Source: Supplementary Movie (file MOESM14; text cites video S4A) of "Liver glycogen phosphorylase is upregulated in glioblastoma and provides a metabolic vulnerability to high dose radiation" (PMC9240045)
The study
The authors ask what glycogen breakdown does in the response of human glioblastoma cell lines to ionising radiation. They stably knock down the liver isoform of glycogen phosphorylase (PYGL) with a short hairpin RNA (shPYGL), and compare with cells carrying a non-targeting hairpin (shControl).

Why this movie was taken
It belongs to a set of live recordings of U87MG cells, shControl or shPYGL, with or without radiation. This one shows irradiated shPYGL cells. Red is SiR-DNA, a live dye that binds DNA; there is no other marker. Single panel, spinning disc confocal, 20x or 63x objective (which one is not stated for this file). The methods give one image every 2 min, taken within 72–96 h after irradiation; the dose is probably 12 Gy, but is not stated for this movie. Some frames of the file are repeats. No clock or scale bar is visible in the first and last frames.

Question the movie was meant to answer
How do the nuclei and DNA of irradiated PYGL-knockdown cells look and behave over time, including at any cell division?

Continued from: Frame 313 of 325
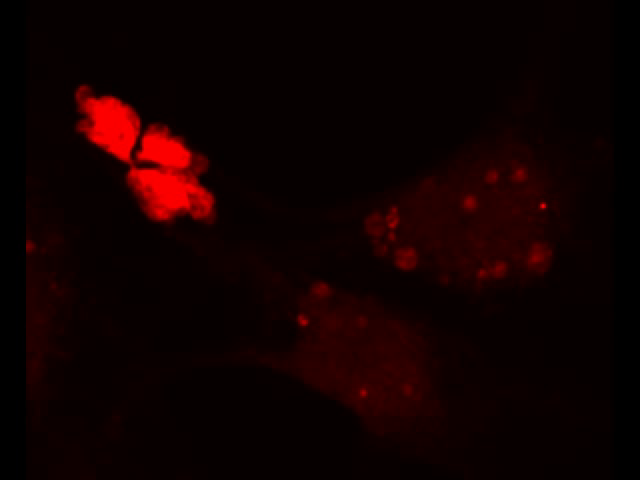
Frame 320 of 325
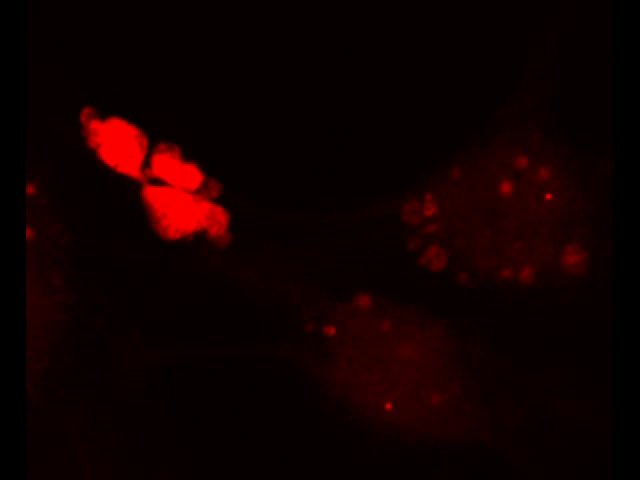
The daughters resume crawling away from the tethered DNA, which confirms that their earlier stillness was an image repeat rather than a pause. Both now lie farther from the masses: the fragment-rich daughter separates more, and the lower one moves less relative to them. Each takes its DNA bodies along, and still neither contains a normal nucleus. Faint strands run back toward the junction, so abscission remains unproven.

The three masses shift together with their points still meeting, as shared chromatin bridges or a cytoplasmic remnant would allow. The two on the right close up along their facing edges, while the dim rounded outgrowth between them persists. They stay very bright, without clear decondensation, although saturation could hide it.

In the fragment-rich daughter, larger bodies remain ring-like or mottled, supporting probable micronuclei. The tiny bright body first moves with the cell, then partly reverses while the others continue, which fits a loose particle carried separately in the cytoplasm or lying outside it.

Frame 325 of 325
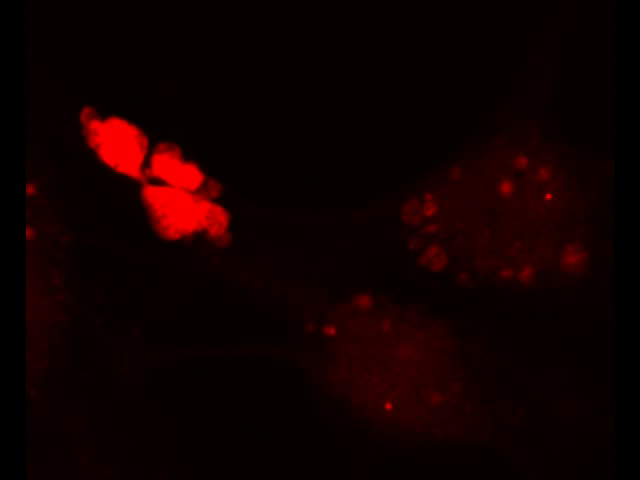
The cells did not visibly change: the three DNA masses still meet at their points, the daughters keep their outlines, and even the independently moving tiny body in the fragment-rich daughter stays exactly in place. This is most probably another repeated image, so it cannot show that migration or decondensation has stopped.

The recording therefore ends with the division unresolved. One irradiated PYGL-knockdown cell has entered mitosis without a visible metaphase plate, and its cytoplasm has split three ways. Most of its DNA remains tethered where the lobes parted, while the two daughters in view hold only small DNA bodies, probably micronuclei. This fits mitotic catastrophe, probably from unrepaired damage and multipolar division, though spindle, envelopes and abscission are unseen. SiR-DNA under illumination can itself entangle chromosomes and cause heavy anaphase bridges in other cell lines (PMC10509460), so the dye may contribute to the tethering. In those cells the chromosomes first formed a normal plate, unlike here. Neither the cells' eventual survival nor PYGL's contribution can be judged from this movie without the control cells.

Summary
Checkpoints normally hold irradiated cells out of mitosis until DNA breaks are repaired. Here one irradiated PYGL-knockdown cell enters mitosis and fails to segregate its genome. The file holds each image for six frames, so it contains 55 different images; at the stated 2 min per image it covers about 1.8 h. The cell stays in interphase, its nucleus turning and reshaping, to at least frame 62 (22 min). Its chromatin condenses visibly from about frame 92 (32 min) and loses its closed outline between frames 116 and 122 (40–42 min), probably at envelope breakdown. No straight metaphase plate or orderly anaphase is seen. The cytoplasm first indents at frame 182 (62 min), about 20 min after breakdown. By frame 188 (64 min) it is lobed around one compact DNA mass, and by frame 206 (70 min) three lobes pinch it unequally, probably around a multipolar spindle. The lobes then spread and crawl apart like daughters. At the end (108 min) three DNA masses, which have grown in area, still meet at their points, while the two daughters in view hold only small DNA bodies, probably micronuclei. A neighbour with misshapen nuclei never divides while in view.

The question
The movie answers this partly. One cell begins with a smooth interphase nucleus (frames 1–62), condenses its chromatin (92–116), forms a disordered mitotic cluster (122–176), divides three ways (182–232) and ends with tethered DNA masses and scattered micronucleus-like bodies (260–325). The neighbour shows lobed or teardrop-shaped nuclei and compact DNA without dividing (62–188). This fits mitotic catastrophe. In the sister recordings an unirradiated knockdown cell, an unirradiated control cell and one irradiated control cell each form a plate and divide in two, but another irradiated control cell also splits its DNA unequally into several nuclei. The catastrophe is therefore not unique to PYGL loss, and one division per movie gives no frequency. Spindle, envelopes and abscission are unlabelled. SiR-DNA under light can itself cause severe anaphase bridges in other cell lines (PMC10509460); the clean divisions with the same dye make it an unlikely sole cause.

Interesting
1. Two daughters crawl away with no normal nucleus (278–325). Cytoplasm may stay motile without most of the genome. I am fairly sure of the movement, less sure that they are separate cells. A membrane marker, an abscission marker such as CEP55, and longer tracking would test this.

2. The cell divides only about 20 min after its nuclear outline is lost, although no plate had formed and one DNA piece still lay apart (122–182). The three sister cells that divided in two took about 12–16 min from outline loss to anaphase, and the irradiated control cell that failed took about 50 min. The spindle checkpoint may therefore have held this cell only briefly, either because stray pieces lacked kinetochores or because a multipolar spindle satisfied it. Confidence is low with one cell and one focal plane. Labelled kinetochores, centrosomes and MAD2 in many cells would help.

3. The neighbour has a tapering nucleus with a DNA-positive strand running to small fragments beside a second, lobed nucleus, next to a dense body (62–188). It may have survived an earlier failed division, with the dense body a pyknotic nucleus or engulfed remnant. Confidence is moderate for the first and low for the second. Tracking from irradiation, with lamin, LAMP1 and cleaved caspase-3 staining, would distinguish these.

